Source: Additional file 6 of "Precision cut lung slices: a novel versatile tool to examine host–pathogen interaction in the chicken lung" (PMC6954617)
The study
The authors cut thin living slices from the lungs of immunologically mature chickens, keep them in culture, and test their viability, structure, inflammatory responses and use for studying infection.

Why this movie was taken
It is part of the live imaging of mononuclear phagocytes in the slices. A 500 µm slice from a CSF1R-eGFP transgenic chicken, 3 days after slicing, was incubated with fluorescent 1 µm latex beads (red). eGFP (green) is driven by the CSF1R promoter and enhancer and marks cells of the mononuclear phagocyte lineage: high in macrophage-lineage cells, low in granulocytes. The slice floated in DMEM under a coverslip in a dish at 37 °C and 5% CO2. Single panel, widefield live-cell microscope, ×10 objective, cropped to a region of interest. Imaging was every 3 min for 18 h; no clock or scale bar is visible in the first and last frames, and the file contains repeated frames, so time per video frame is uncertain.

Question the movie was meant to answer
Do the green cells in the cultured slice change position or shape over time, and how do they behave relative to their surroundings and the beads?

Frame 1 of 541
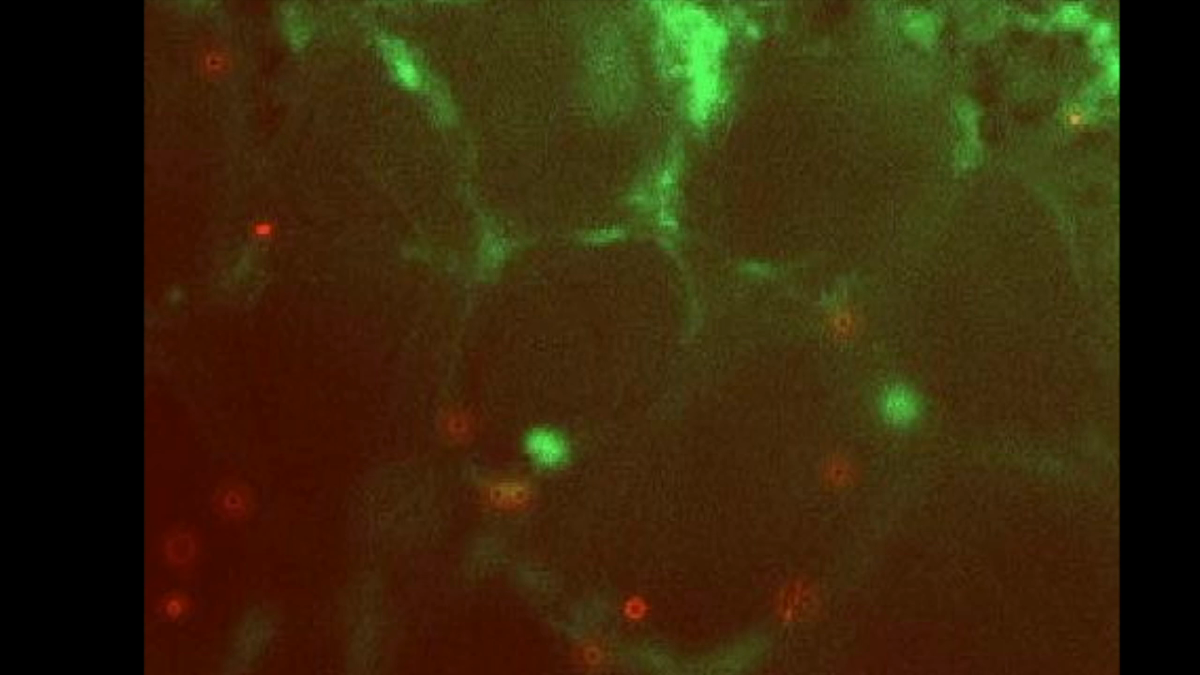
CSF1R-eGFP macrophage-lineage cells line the walls of a living chicken lung slice, three days after cutting. Unlike mammals, birds ventilate a fixed-volume lung by flow through parabronchi, whose walls open into atria leading to the air capillaries. The rounded dark spaces here are probably atria, and the thin partitions between them interatrial septa. In other work on this reporter line, most such cells sit in the interatrial septa and infundibula, and very few phagocytes lie free in the airways [PMC6389226]; epithelial cells of the atria also take up particles [PMC4910195].

At the start, most eGFP lies along the partitions: elongated cells follow the walls, angular ones occupy the junctions, and dense clusters merge into a bright mass where single cells cannot be separated. Two bright, compact, rounded cells stand apart from this network. They may be mobile macrophages, but rounding also fits weak adhesion or stress, and one frame cannot decide.

The latex beads act as inert phagocytic targets. Most lie away from bright cells, many out of focus. A pair sits close to one rounded cell, and another bead overlaps a dense cluster, but widefield overlap does not prove uptake. The movie will test whether these cells crawl, reshape and collect beads, or stay put.

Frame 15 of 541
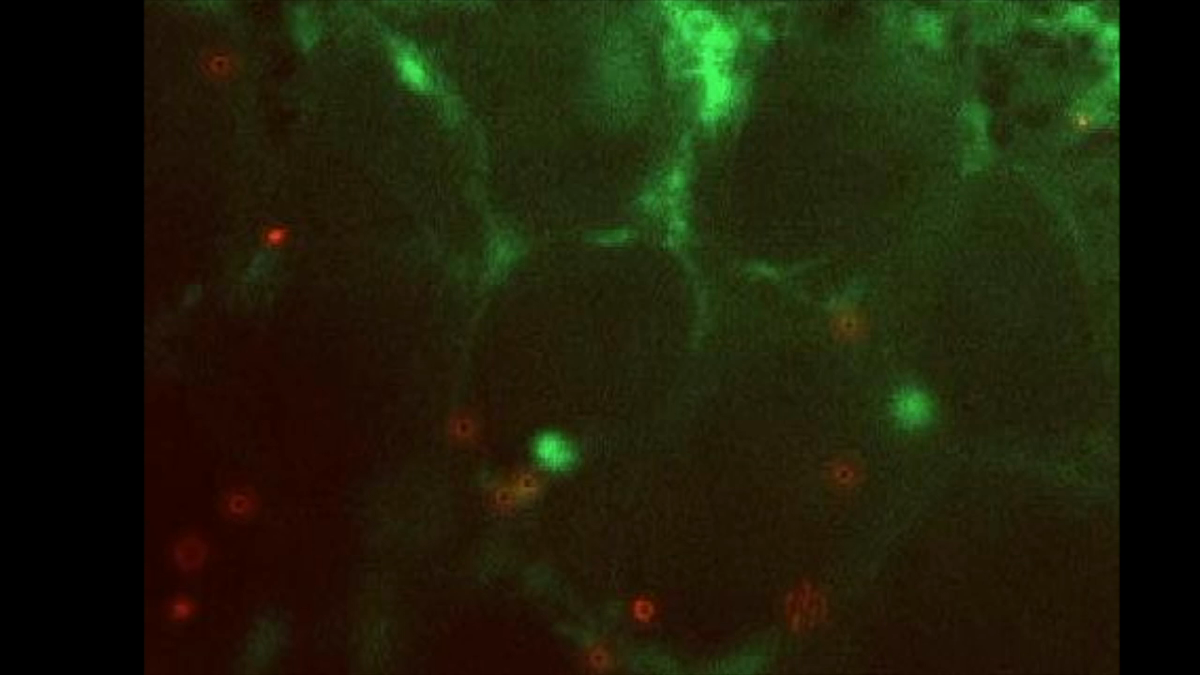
The septal macrophage-lineage cells mostly hold their positions while reshaping slightly, as expected of resident phagocytes that probe from an anchored body. The whole slice slides a little, carrying partitions and cells together, so this shared shift is not migration. After allowing for it, a spindle-shaped cell on one septum shows a thin process along the wall that was barely apparent at the start, and its angular neighbour beside a bead changes the outline of its arms. Actin-driven extension is likely, though a focus shift or the falling background haze could also reveal existing processes.

The clearest bead movement is in the pair beside the rounded cell. Late in the interval the pair pivots, one bead swinging toward that cell, and the dim eGFP signal around them tilts with it. They are therefore probably held on or inside a second, fainter phagocyte, but uptake remains unproven. Both bright rounded cells stay compact and do not crawl, weakening the idea that they are mobile, at least so far.

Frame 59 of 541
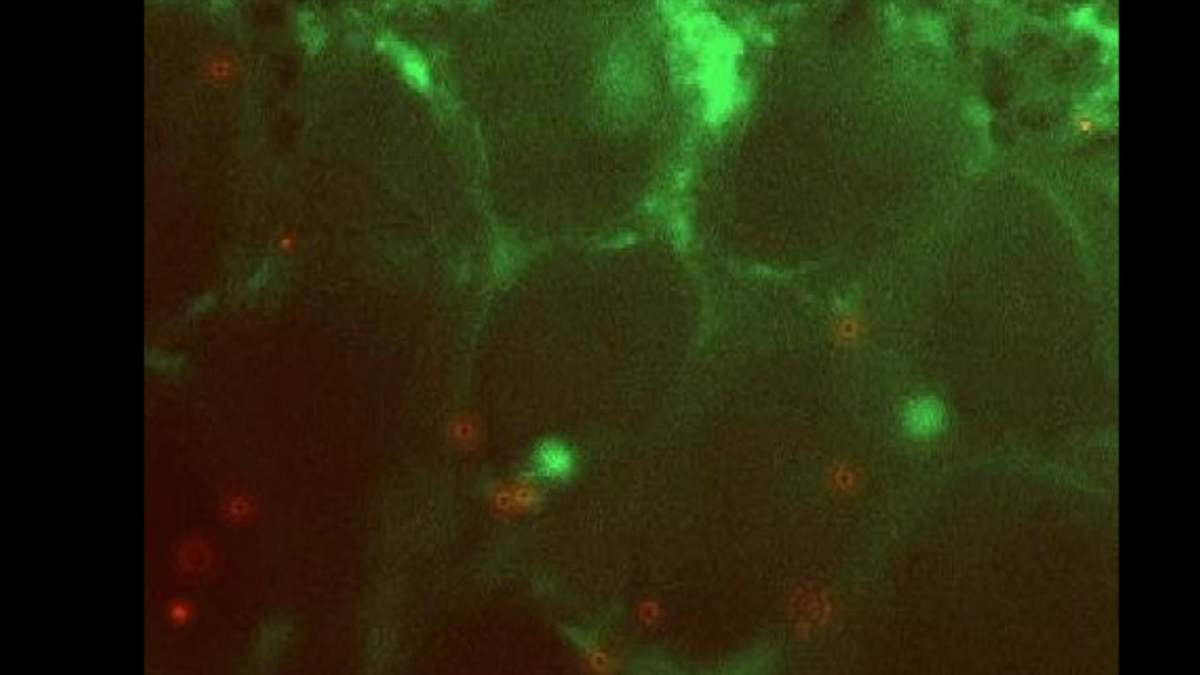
The resident septal network still behaves as an anchored population: the branched junction cells and the spindle cell keep their places along the partitions and change only slightly in outline. The slice settles unevenly. Near the open left margin, a septum carries its faint elongated cells and a bead farther than most other beads moved, so tissue strain rather than migration probably explains that shift. A cell at the edge of that region becomes visible and lengthens, which may combine the strain with real extension.

The earlier view that both rounded cells stay put needs softening. The one farther from the bead pair moves about a third of its diameter away from neighbouring beads in the first half of the interval, then nearly stops. It stays round with no visible leading edge, so loose attachment fits as well as crawling.

The bead pair pivots again early on, then stays together beside the other rounded cell, consistent with a shared tether or phagocyte. Brighter haze affects the whole field, so it does not indicate increased CSF1R promoter activity.

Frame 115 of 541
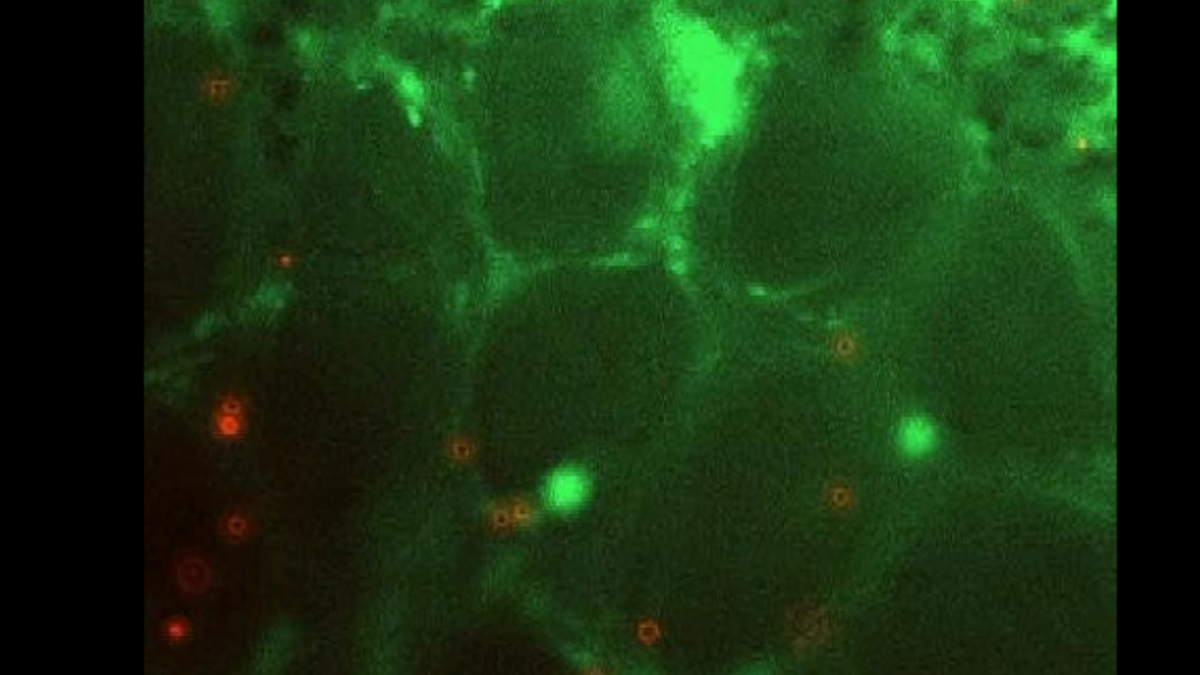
A cluster of beads now travels through the slice while most of its neighbours stay in place. It comes in from the lower edge near the open left margin about two-thirds through the interval, then climbs through the dark space, tumbling, and finally curves toward the margin. In eight successive images it covers roughly nine widths of a rounded cell, with one brief step back and one jump of more than two widths. The cluster stays together and passes stationary beads, so slice drift cannot explain it. A phagocyte with too little eGFP to see could be carrying it, perhaps a granulocyte, but loose debris in moving fluid fits too, since the cluster carries no eGFP beyond the bleed-through seen at stationary beads.

The rounded cell beside the bead pair moves away by about half its diameter, gradually, then nearly stops. The pair stays behind with its dim eGFP halo, so this cell has not swallowed it; a fainter neighbour may still hold it. The other rounded cell mostly follows the slice.

The septal cells keep their places. The bright spindle cell on the upper septum becomes thinner and broken into spots late on, with new specks nearby, which could reflect reshaping, fragmentation or a focus change.

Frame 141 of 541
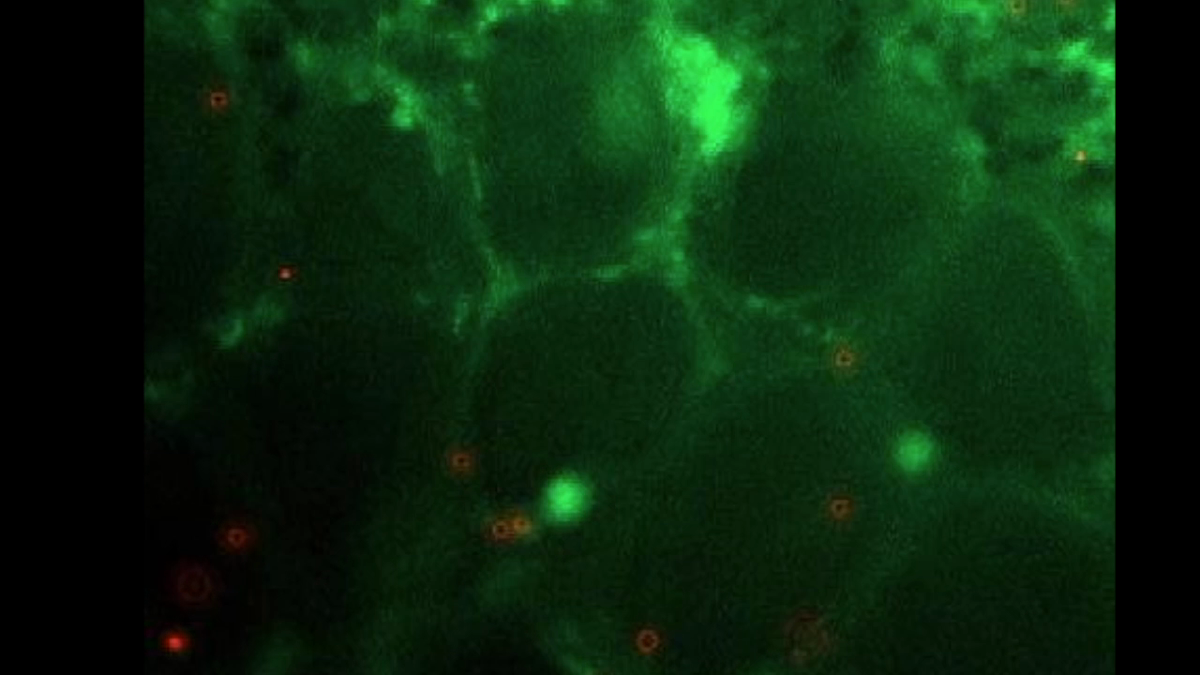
The macrophage-lineage cells on the septum near the open left margin are now clearly reshaping. The lower of two neighbouring eGFP patches advances along the wall toward the upper one by nearly a rounded-cell diameter, fairly steadily, and curls into a hook as the gap closes. The bead beside them follows only the slice drift, so crawling or actomyosin contraction fits better than strain, although a bead at another depth might not report strain. Two cells meeting and one cell pulling in its body would look alike here. The upper-septum spindle cell draws into a shorter, angular mass, which weakens the idea that it was fragmenting.

The travelling bead cluster vanishes very early, between one image and the next, while its neighbours stay. Loose debris carried off by fluid fits, as does a dim carrier cell leaving focus.

Both rounded cells stay essentially anchored, and the bead pair remains outside the nearer one. The farther one dims, but as haze also falls, reduced promoter activity cannot be inferred.

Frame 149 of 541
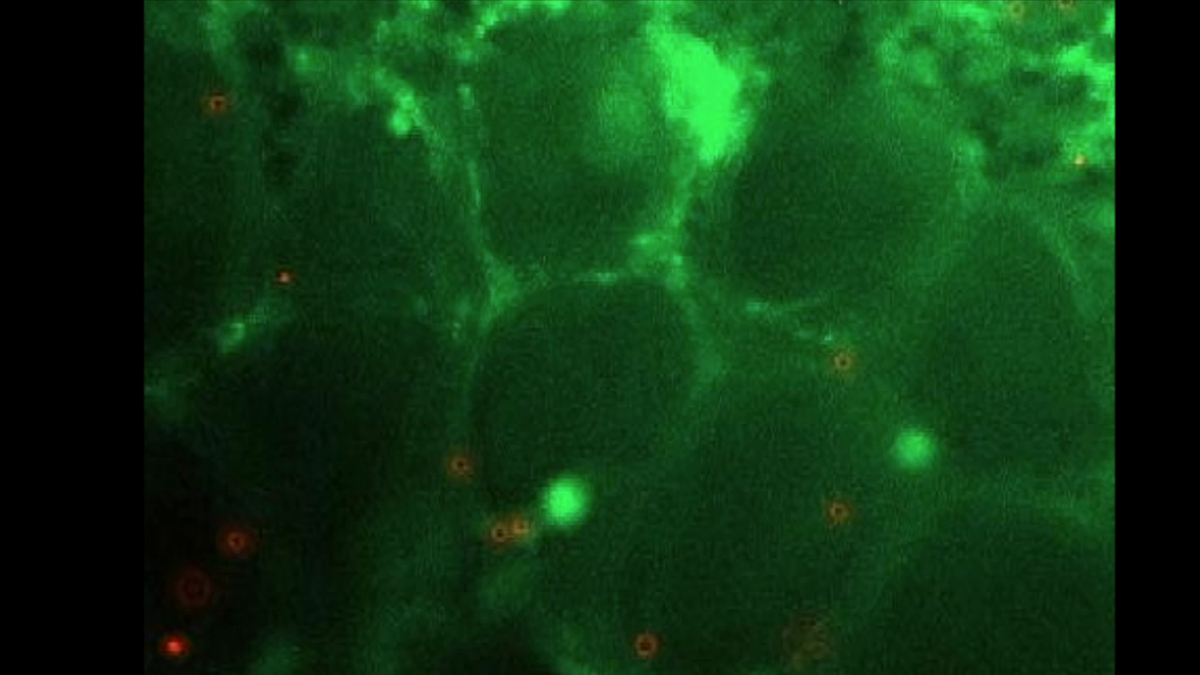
The left-margin septal cell stops advancing and rounds up its outline. Its hook fills in by about mid-interval, leaving a denser patch that afterwards moves little beyond the slice drift shown by the bead beside it. This fits a cell pulling in or folding over a protrusion after a short advance, although a small focus change could also fill the hook. It still cannot be told whether it has joined its upper neighbour.

On the septum leading to a bead at the central junction's far side, the spotted cell now shows a fine, more continuous process. It probably extended along or off the wall, but brighter haze across the field may help reveal it, and that field-wide rise is not evidence of promoter activity.

The farther rounded cell hops by nearly a quarter of its diameter against the slice drift, in one step between two images, and stays round. A single jump followed by rest fits a loosely attached cell settling on a new foothold better than steady crawling. The other rounded cell and the bead pair simply ride with the slice, with no sign of uptake.

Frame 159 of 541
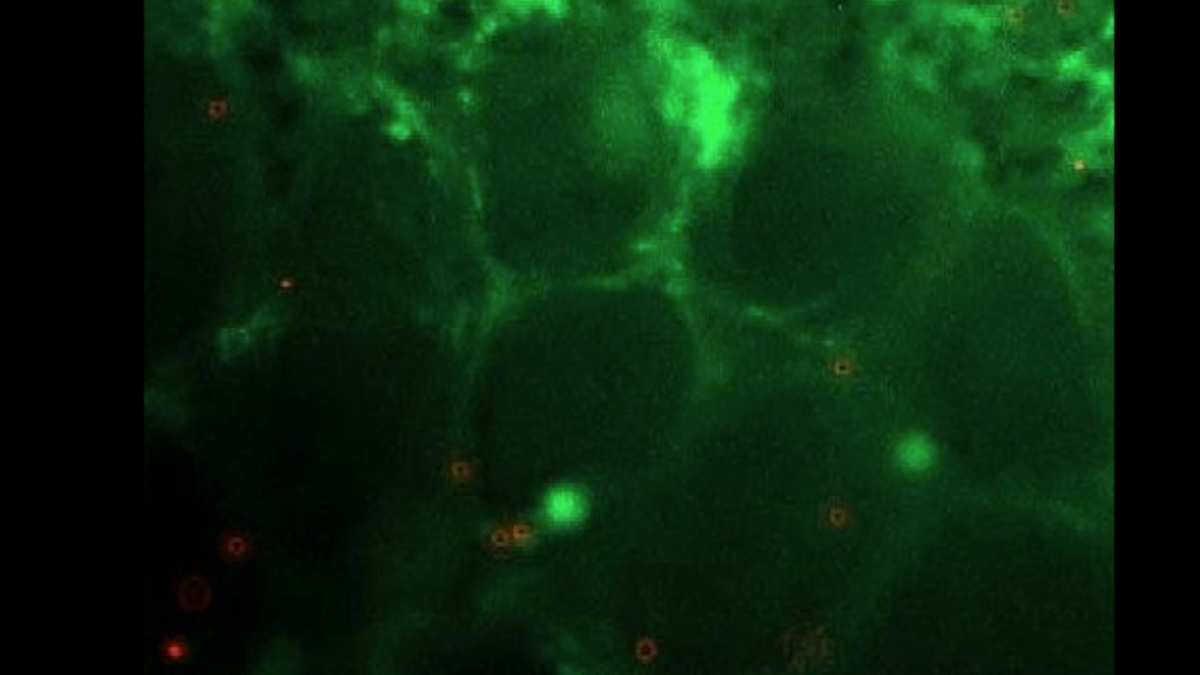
The septal cell near the open left margin keeps remodelling in place. Its filled-in patch opens early into a ring around a dim centre, and by the end the ring is angular, while the cell moves only with the slice, like the bead beside it. This revises my last reading: the hook had not been stably pulled in. The cell may be looping a process around a gap, or a vacuole may be excluding cytoplasmic eGFP. No bead lies in the hollow, so nothing suggests it is a bead-filled phagosome, though a focus change could also expose the dim centre.

On the septum beyond the central junction, the spotted cell's arm toward the bead now looks more continuous, beside its finer second process. Because the haze has fallen, brighter haze cannot explain this, so extension or refocusing is more likely. The bead itself has not moved toward the cell.

Both rounded cells and the bead pair essentially ride with the slice, giving no new sign of crawling or uptake.

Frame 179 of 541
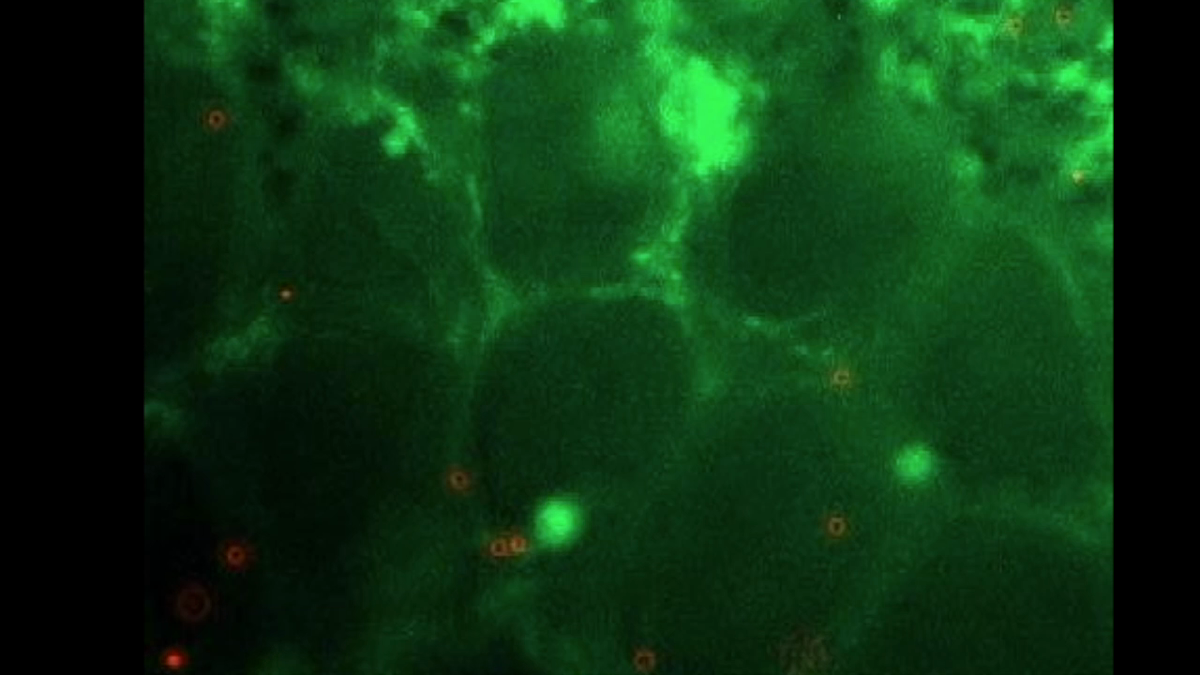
The septal macrophage-lineage cells keep remodelling their processes without leaving their posts. Near the open left margin, the ring collapses early into a flatter, spotted patch stretched along the wall, while the neighbouring bead follows only the slice drift. A short-lived opening fits a looped process or transient vacuole better than a lasting compartment, though refocusing remains possible.

Beyond the central junction, the spotted cell's arm toward the bead loses its continuity early, leaving a short segment near the atrial wall and separate spots beside the bead. The field brightens late, so fading haze cannot explain the lasting gap; the arm probably thinned, partly retracted or tilted out of focus. This weakens the idea that it was reaching for the bead, which still has not been drawn in.

The nearer rounded cell moves gradually toward the bead pair by about a sixth of its diameter, partly reversing its earlier departure. It stays round and the pair remains outside, so rocking on a loose attachment fits as well as slow crawling. The farther rounded cell mostly rides with the slice.

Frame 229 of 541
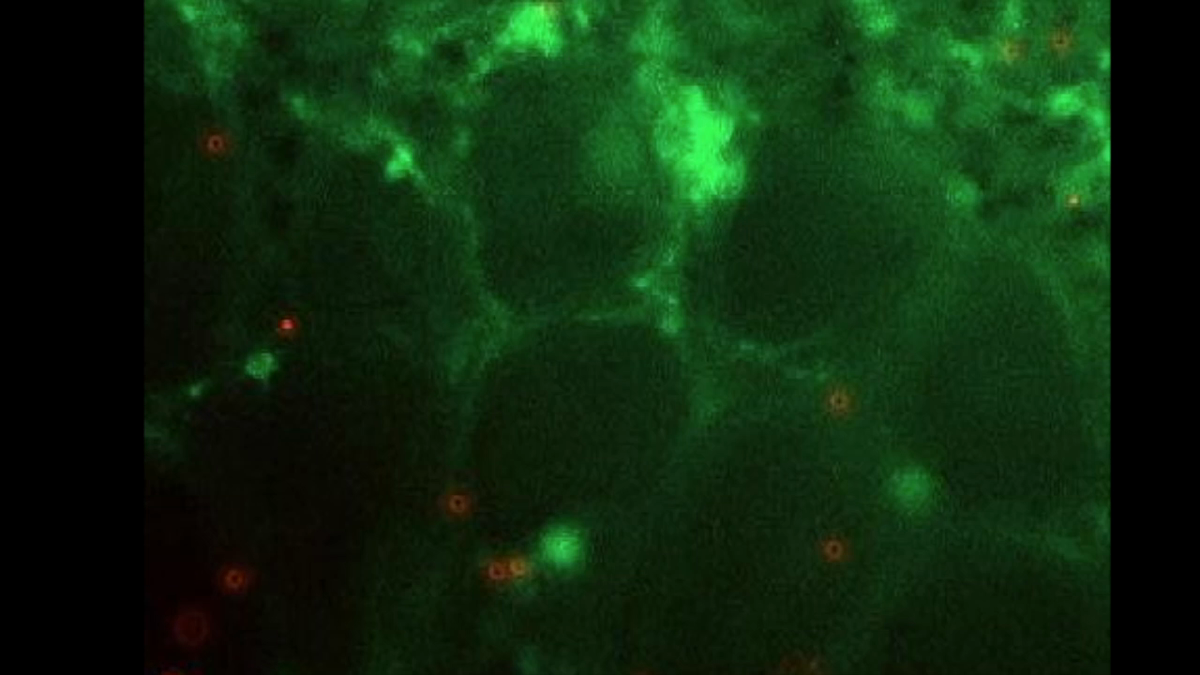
The septal cell near the open left margin undergoes its clearest change so far, gathering its stretched, spotted body into a compact, bright patch linked by a thin strand to smaller eGFP spots farther down the septum. The outlying spots first show about a third of the way through, and the main patch tightens in the second half, its centre now lying nearer the upper end of its former spread. Actomyosin contraction with a trailing tail fits this. The start of detachment, or a second cell arriving from the margin, would look similar, and sharper focus may help. The neighbouring bead sinks slightly more than the slice, mostly late, so local tissue strain also contributes; the bead stays outside the patch.

A faint eGFP body also leaves the dim septal patch below the bead pair around mid-interval, moves up by almost a rounded-cell diameter and stops against the pair. A weakly labelled phagocyte reaching the beads would explain this, though a process extending into focus is possible.

The spotted cell's arm beyond the central junction becomes nearly continuous again early on, so its gap was not lasting; its bead only follows the slice. The nearer rounded cell moves back out by about a fifth of its diameter. The farther cell fades and blurs, so defocus is likelier than lost promoter activity.

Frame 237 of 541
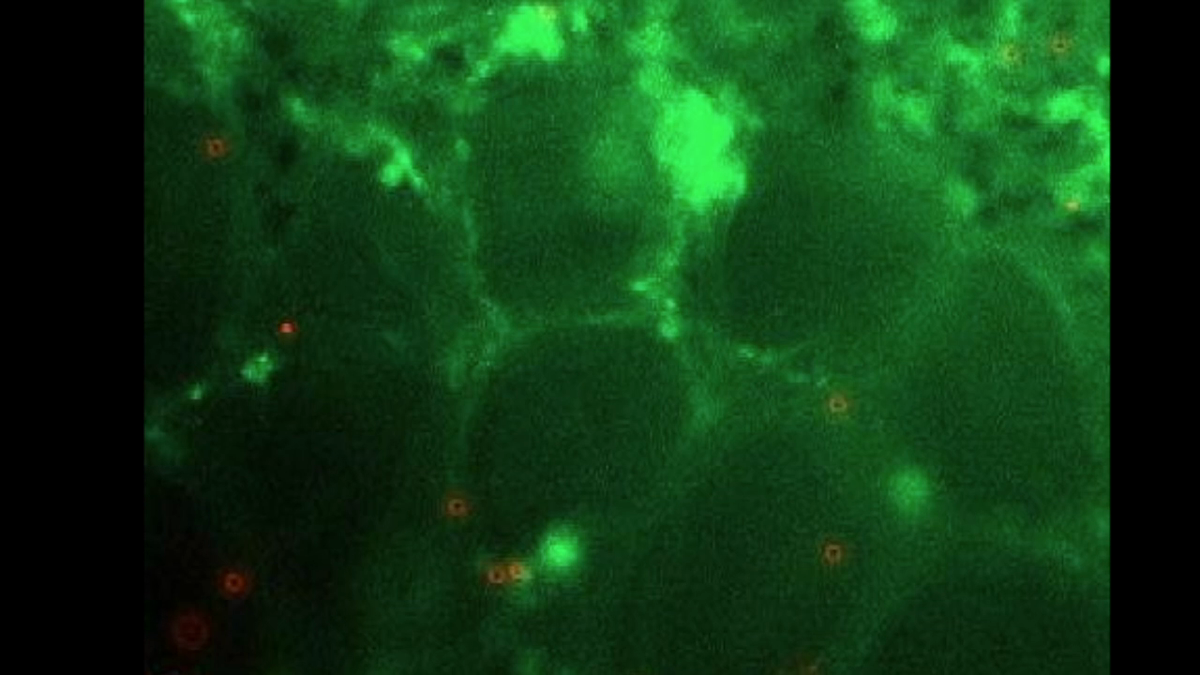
The septal cell near the open left margin has stopped contracting and slightly loosens its outline. Its compact, rounded patch becomes more angular from about mid-interval, drawn out a little along the septal axis, while its centre mostly rides with the slice like the bead beside it. Renewed small protrusions from an anchored body would explain this, though the change is slight and a focus shift could produce it. The outlying eGFP spots keep their spacing from the patch, so the cell shows no progress toward detaching, which weakens that possibility from my last note without ruling it out.

Elsewhere the population holds its posts. The spotted cell's arm beyond the central junction remains traceable toward a bead that still follows only the drift. Both rounded cells and the bead pair also ride the slice, with no new sign of crawling or uptake. Tissue and haze brighten together across the field, so increased promoter activity cannot be inferred.

